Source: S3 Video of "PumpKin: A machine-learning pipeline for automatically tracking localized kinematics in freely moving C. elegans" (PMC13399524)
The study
The authors develop software to measure pharyngeal pumping (feeding movements of the grinder, a structure in the pharynx) in freely moving, unlabelled Caenorhabditis elegans. One trained object detector (Faster R-CNN) looks for the pharyngeal bulb, the part of the pharynx containing the grinder, so that a small region around it can be cropped; a second looks for the grinder.

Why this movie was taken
It is an additional example of the first detector applied to a single day 1 adult on a lawn of OP50 bacteria. Brightfield, stereomicroscope at 6.3x, no fluorescent label. The small cyan mark is drawn by software and is presumably the detector's output for the bulb; the paper does not explain the colour. Strain (N2 or eat-2 mutant) and prior feeding or starvation are not stated for this file. Single panel. Study recordings were generally 30 s at 22 frames per second; no clock or scale bar is visible, and many frames in the file are duplicates. The plate could be moved by hand to keep a worm in view.

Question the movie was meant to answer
Where does the detector place the pharyngeal bulb, frame by frame, as the worm behaves freely on the lawn?

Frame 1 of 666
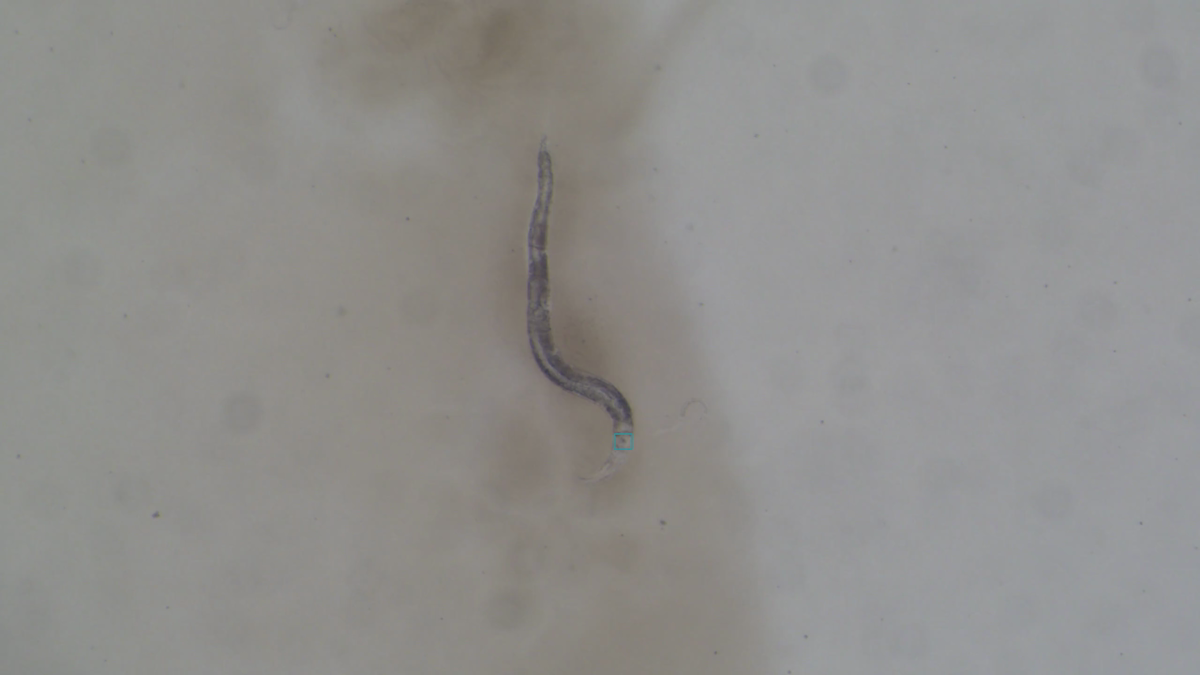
A single adult hermaphrodite or similar day 1 worm lies bent on its bacterial food, and the organ of interest is its pharynx, the muscular pump in the head. From other work, corpus and terminal bulb muscles contract together to draw in bacteria, then relax to expel liquid. In the terminal bulb, the cuticle-lined plates of the grinder swing with each contraction and crush cells before they enter the intestine. Pharyngeal muscle is myogenic, but MC motor neurons drive fast pumping, about four per second on food, and M3 neurons shorten each contraction. Separately, body-wall muscles bend the worm, so the pump has to be followed on a moving head.

The head is the pale, slender, curved end: the pharynx is nearly clear, whereas the intestine behind it is dark with granules. The detector's box sits just in front of that boundary, around a small dark spot, which fits the grinder within the terminal bulb. The opposite end tapers to the tail. Alternating body bends, sharpest behind the head, show dorsal and ventral muscles contracting unequally along the body. The worm is near the edge of a darker patch, probably thicker lawn. One frame cannot show whether it is crawling or pumping.

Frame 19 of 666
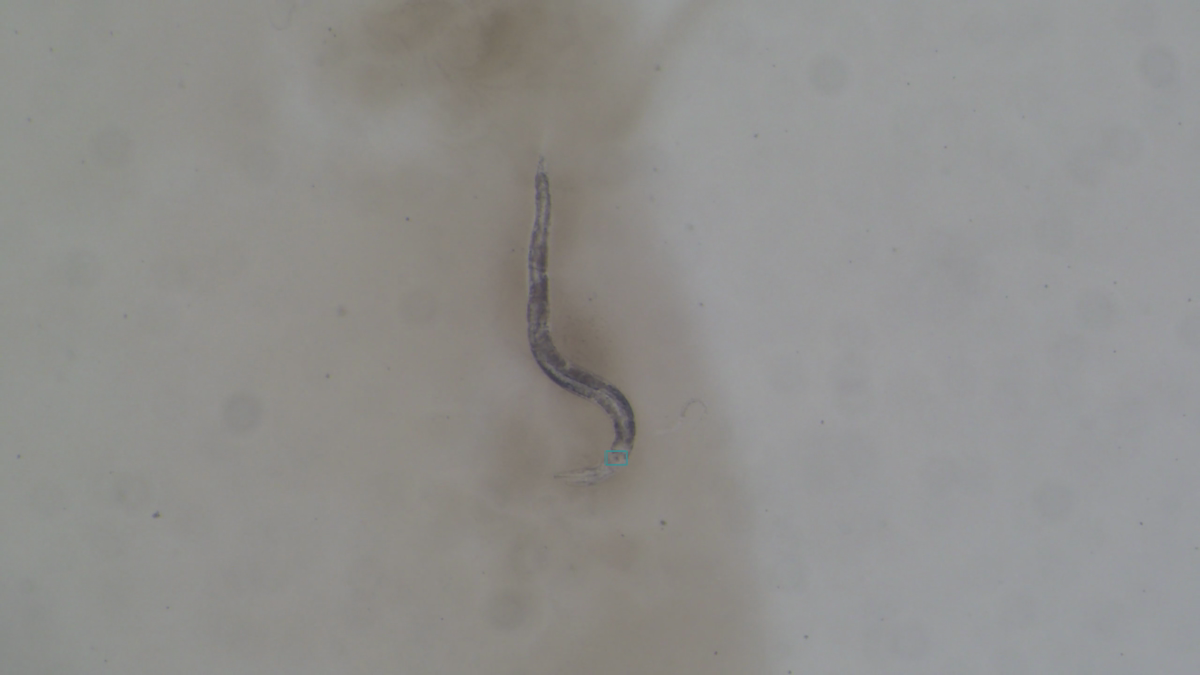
The worm is crawling forward, slowly. The tail tip advances by roughly a twentieth of a body length while specks on the plate stay put, so this is the worm's own movement. The trunk slides along nearly the same curve instead of swinging sideways, which is how crawling works: each segment bends where the one ahead of it bent. From other work, B-type motor neurons sense bending in front of them and pass the wave toward the tail, driven by AVB interneurons.

The head leads by curving further to the side as it advances, so head muscles on the inner side of that bend are probably shortening. This carries the terminal bulb forward and sideways, and the detector's box stays with it, keeping the dark spot inside. That supports the grinder identification, but the spot is too small here to separate a pump from the head's own motion.

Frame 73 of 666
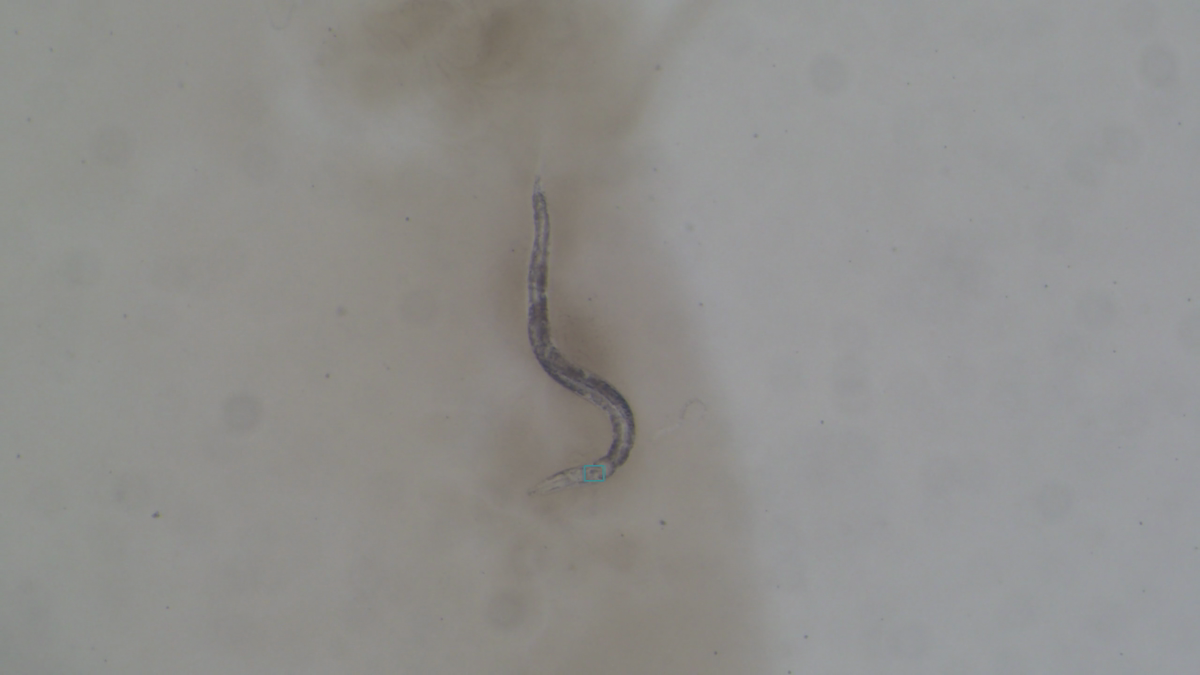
The worm is slowing its forward crawl while its head turns from one side to the other. The tail advances mostly in the first third of the interval, then barely creeps, gaining about a twentieth of a body length in all, a distance it covered earlier in a third as many frames. The trunk keeps nearly the same S-shaped curve, so little bending wave is passing back. On food, dopamine is known to slow crawling, a possible cause here, but so is an ordinary brief pause.

The nose first curls deeper into the existing bend, then swings back and away from it, straightening the head. Head muscles on the opposite side are probably now shortening as the first side relaxes, either to sample the food or to start the next body bend. The nose swings more than the terminal bulb, which mainly follows the neck's path. The box keeps the presumed grinder enclosed throughout, but pumping remains unresolved.

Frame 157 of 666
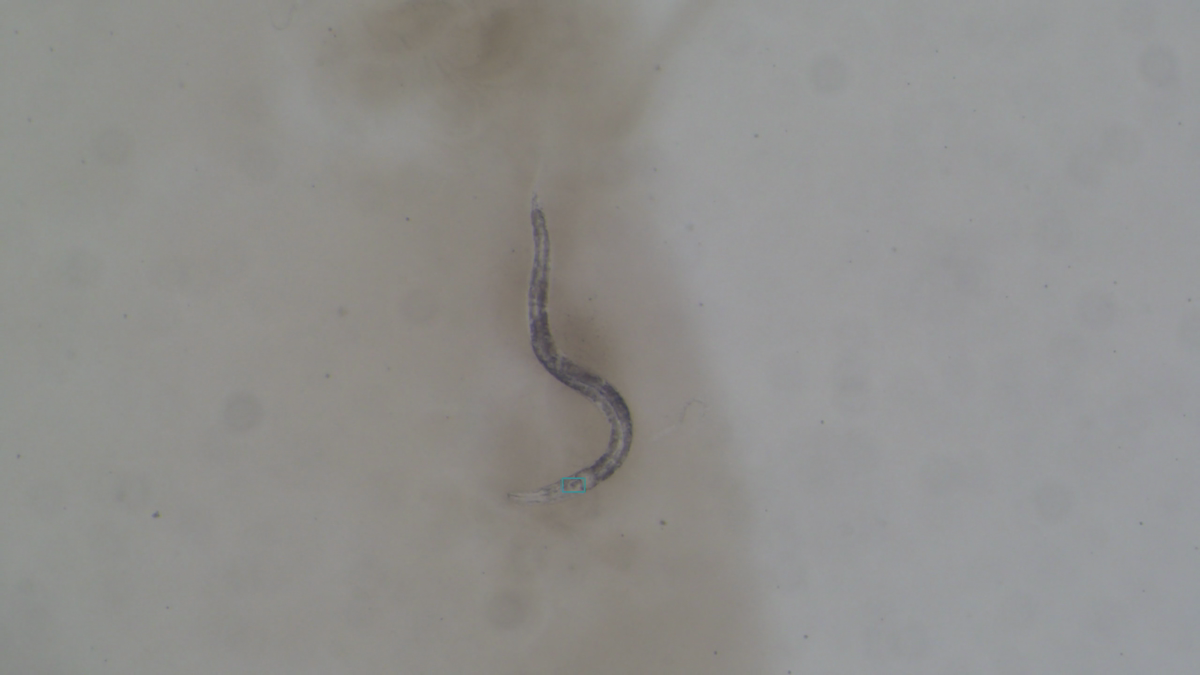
The worm keeps creeping forward while its nose repeatedly flicks from side to side, so head and trunk muscles are working on different rhythms. The tail gains only about one twenty-fifth of a body length, mostly in a short burst in the first half of the interval, and the trunk slides along nearly the same S-curve. Meanwhile the nose reverses direction several times without sending a new bend into the neck. That favours exploratory head movement over the start of a body bend, the alternative I left open earlier. From other work, RMD and SMD motor neurons drive head bending, with touch-sensitive OLQ and IL1 neurons shaping these foraging swings; here they probably let the nose sample the lawn while the body barely moves.

The terminal bulb advances along the neck's path and swings much less than the nose. The box follows the presumed grinder; its changing size is probably detector variation, not bulb contraction, so pumping remains unresolved.

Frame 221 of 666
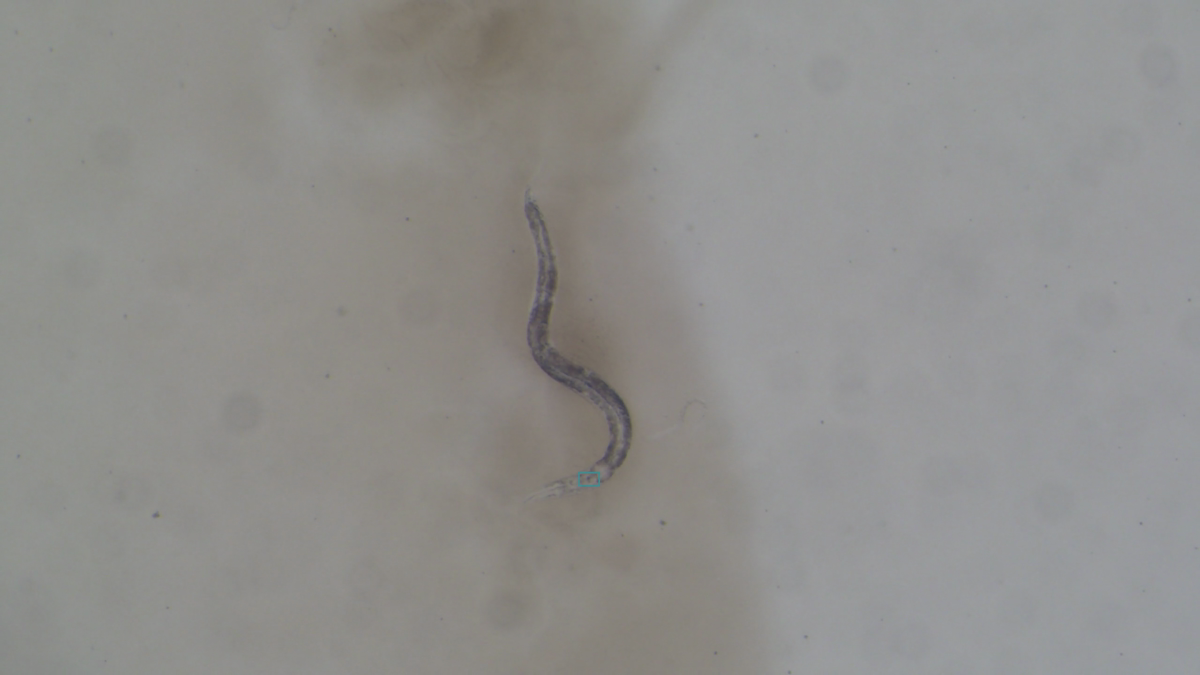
The worm stops its forward creep and then begins to back up. For roughly the first two-thirds of the interval, the trunk and terminal bulb hold nearly still while the nose makes only small swings. Then the bulb is drawn slightly back along the neck's path, and in the last few frames the nose, bulb and tail all shift tailward by about a twentieth of a body length or less, while specks on the plate stay put.

The tail now leads, and the rear body gains a bend that was weak before, while the bend behind the head barely changes. That fits a wave starting at the rear. From other work, AVA interneurons and A-type motor neurons drive backward crawling, and short reversals are common in worms lingering on food. No trigger is visible, so this one may be spontaneous.

While the bulb is still, the presumed grinder switches between a compact dark spot and a fainter one every few frames, more than the tissue around it changes. That fits pumping and suggests the worm is feeding during the pause, though the strokes are too faint here to count. The box then retreats with the bulb, so the detector also follows reversed movement.

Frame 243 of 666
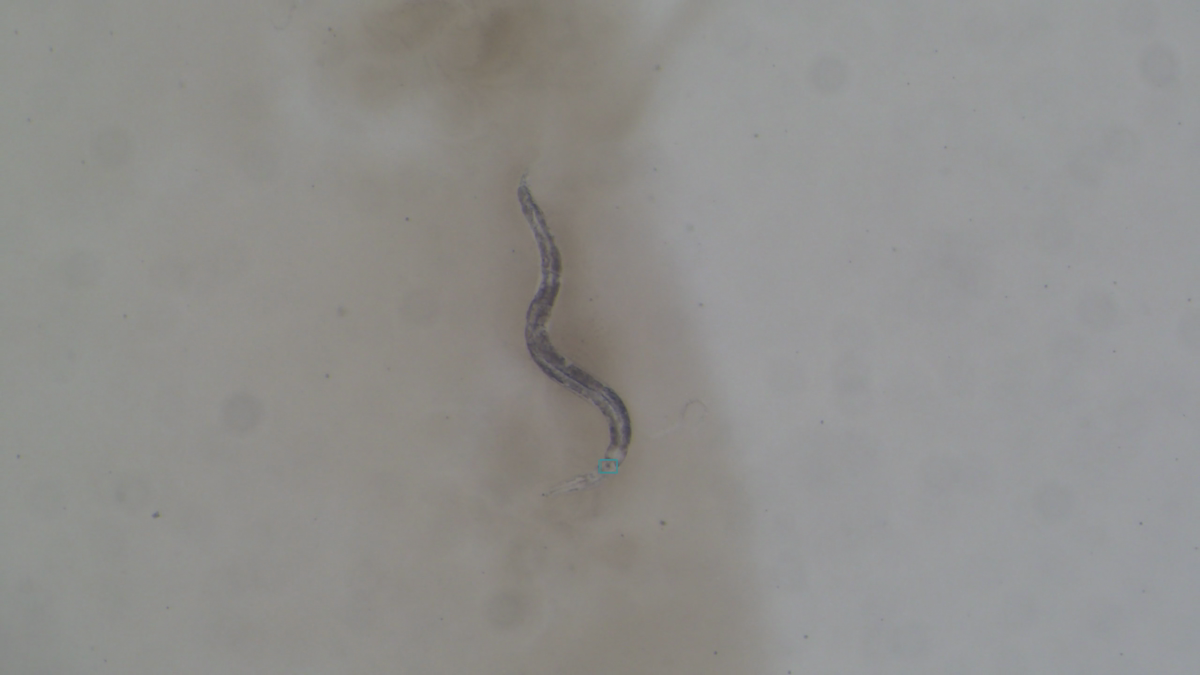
The worm keeps backing up, so the reversal is more than a brief twitch, but it is slow and seems to lose speed. The terminal bulb retreats about a twentieth of a body length, fastest in the first third, and is drawn into the path left by the neck. The tail advances less than the bulb retreats. The rear bend deepens and probably takes up the difference, which supports a backward wave starting near the tail, presumably driven by A-type motor neurons. Farther forward, the trunk mostly slides through its existing curves.

The nose still flexes slightly one way and then back. From other work, tyramine from RIM neurons suppresses head swings during touch-evoked escape. This slow retreat with some remaining head movement therefore looks more like a mild spontaneous reversal, though the swing is too small to settle it. No sharp turn has begun.

The box stays on the presumed grinder; pumping remains unresolved.

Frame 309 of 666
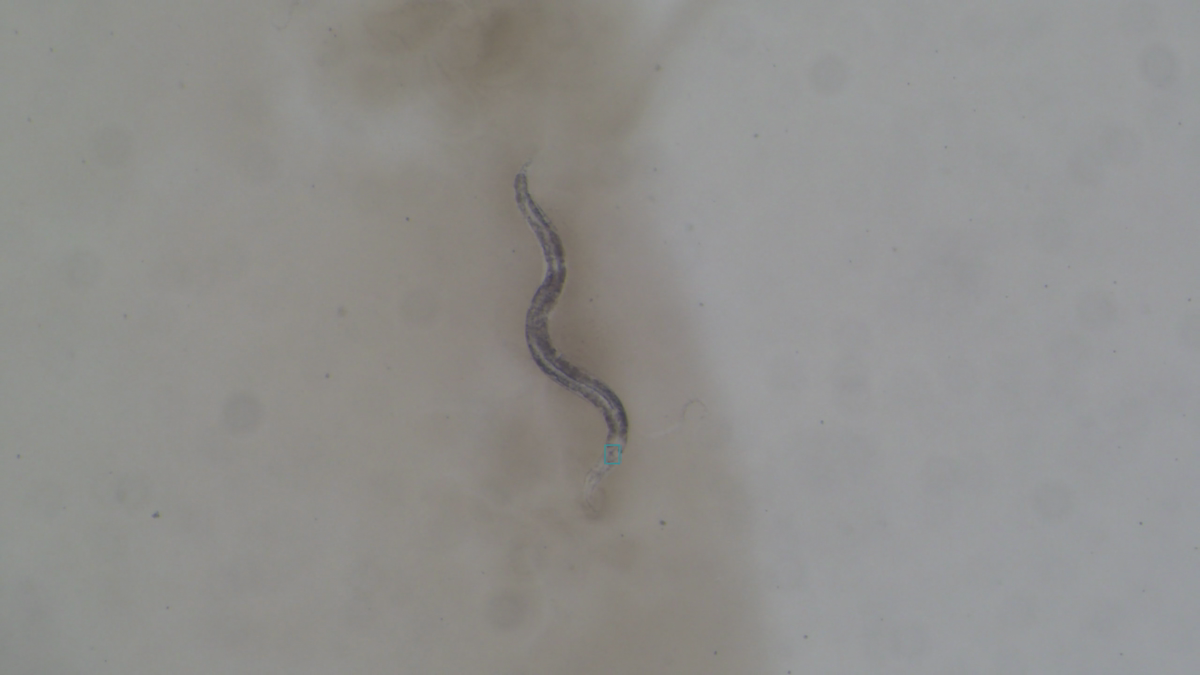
The worm's reversal runs down and stops, while its head uncurls into a new direction. The terminal bulb and tail keep creeping tailward, ever more slowly, for about the first two-thirds of the interval, covering only a thirtieth of a body length or so, then hold nearly still. The trunk keeps its S-curve, so the backward drive, presumably from A-type motor neurons, probably fades before another full wave develops.

The nose swings out of its bend in steps, with one small flick back, until the head points almost straight ahead of the bulb. Head muscles on the opposite side are probably shortening, perhaps under SMD and RMD control. Continued head movement during the retreat further favours a mild reversal over an escape. The worm is reorienting modestly, with no deep omega turn, and the bulb has not begun to advance.

The box becomes narrower and taller as the head swings, so its shape partly follows bulb orientation, beyond the detector variation I proposed earlier. Pumping remains unresolved.

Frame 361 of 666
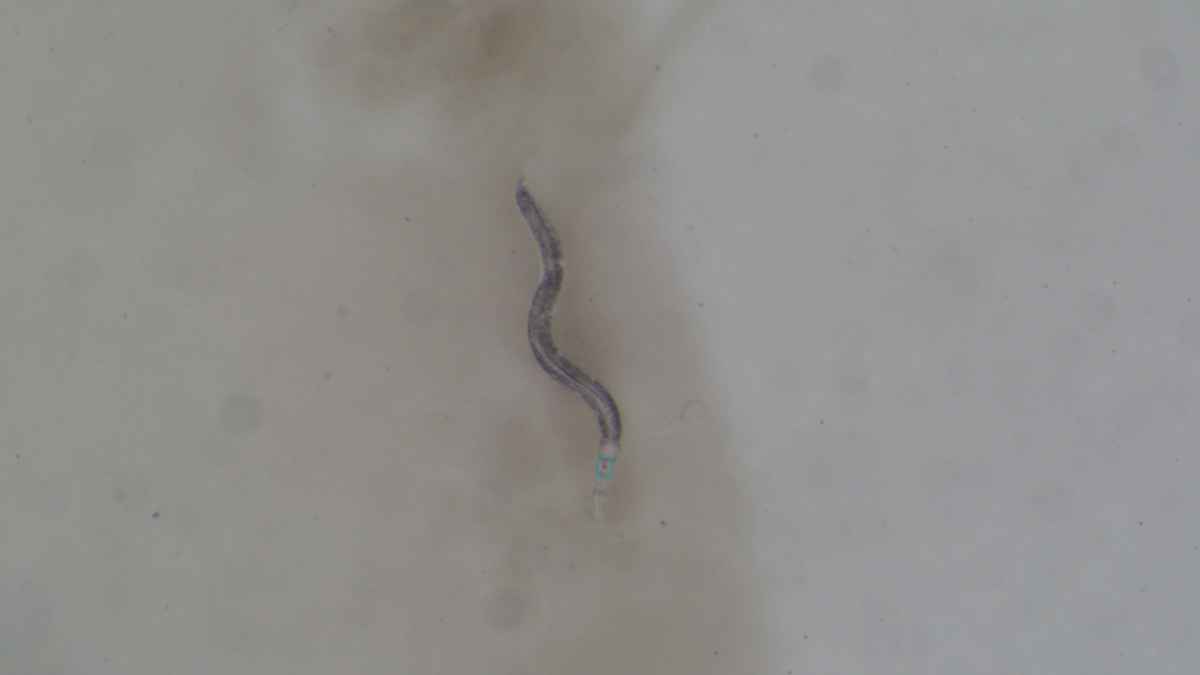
The worm squeezes its rear body while its trunk stays put, the posterior body contraction that opens a defecation cycle. Over about 20 frames the rear quarter shortens by about an eighth, drawing the tail tip forward. It also thickens, and the pale stripe of its gut lumen closes. A landmark at mid-body hardly moves, so this is contraction and not a forward crawl. From other work, a calcium wave starting in the posterior intestine makes gut cells release protons, which open channels on the overlying body-wall muscle and contract both sides at once (PMC4657007).

The squeeze pushes gut contents forward (PMC2409367), which fits what happens at the other end: the pale pocket at the very front of the intestine swells, and the bulb is carried forward by about a thirtieth of a body length. The rear then stays short, starting to lengthen only near the end. Meanwhile the nose finishes swinging into line with the bulb, which also adds to the bulb's shift.

The box advances with the bulb. With the head nearly still, the grinder is now readable: it alternates every other sampled frame between a compact dark spot nearer the intestine and a fainter one farther forward. That fits pumping strokes, so the worm probably keeps feeding through the contraction. A second small mark farther forward may be the metacorpus.

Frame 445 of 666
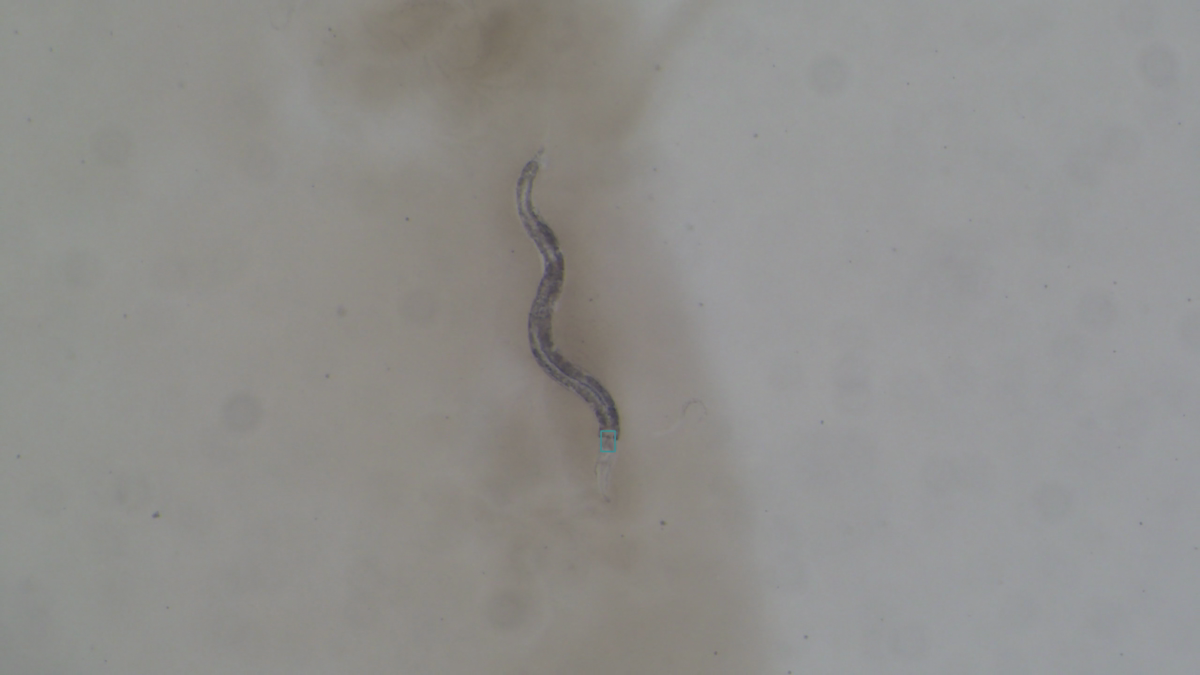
The worm completes its defecation cycle: the rear relaxes, the front contracts and the gut is emptied. Over the first half of the interval the rear body lengthens again, to slightly more than before the squeeze, and the tail hooks into a bend. From other work, the posterior contraction often relaxes unevenly and leaves such a bend (PMC4657007). The trunk slips tailward by only about a fortieth of a body length over the whole interval, so this is little more than a slow drift backward.

At about frame 411 the front of the body abruptly shortens. Within about a dozen frames the bulb is pulled back by about one twenty-fifth of a body length, four times as far as the mid-body. The pale pocket at the front of the intestine collapses to less than half its length. This is the anterior contraction, which from other work drives gut contents toward the rear (PMC2409367). Almost together with it the tail unhooks, and by frame 423 a bright patch of material appears beside the anus: the expulsion. AVL and DVB neurons drive enteric muscles in this step by releasing GABA (PMC9120479); neither is visible here. The patch then fades as the worm holds still.

Grinder strokes continue until just before the front contracts. After that the bulb is pressed against the intestine, the box takes in the intestine's dark front rim, and the strokes cannot be followed.

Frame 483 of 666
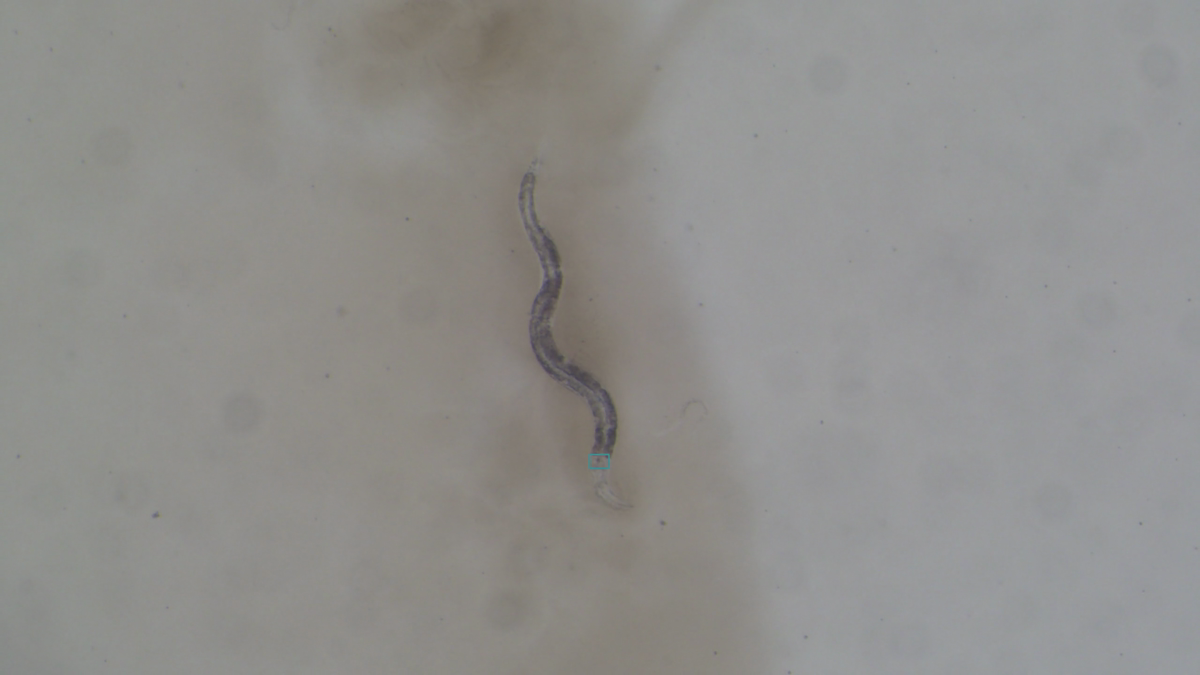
The worm holds still after the expulsion and then crawls forward, with the head leading. The bulb, trunk and tail stay put for about the first half of the interval. The bulb then advances by roughly a twentieth of a body length, with the mid-body close behind and the tail covering less distance. The hooked rear bend partly unfolds as the tail is drawn into the path of the trunk. From other work, forward crawling becomes more likely just after expulsion, which may carry the worm off its own waste (PMC4657007). This would need B-type motor neuron drive, which is not visible here.

The front of the body curves one way while the nose bends the other, placing a new, opposite bend at the neck. Unlike the earlier nose flicks, it comes with forward movement and a sideways shift of the bulb, so it may be starting a new body wave.

The bulb and front of the intestine advance together, and the pale pocket between them stays nearly closed, so the emptied front of the gut has not refilled. The box follows the bulb; pumping remains unresolved.

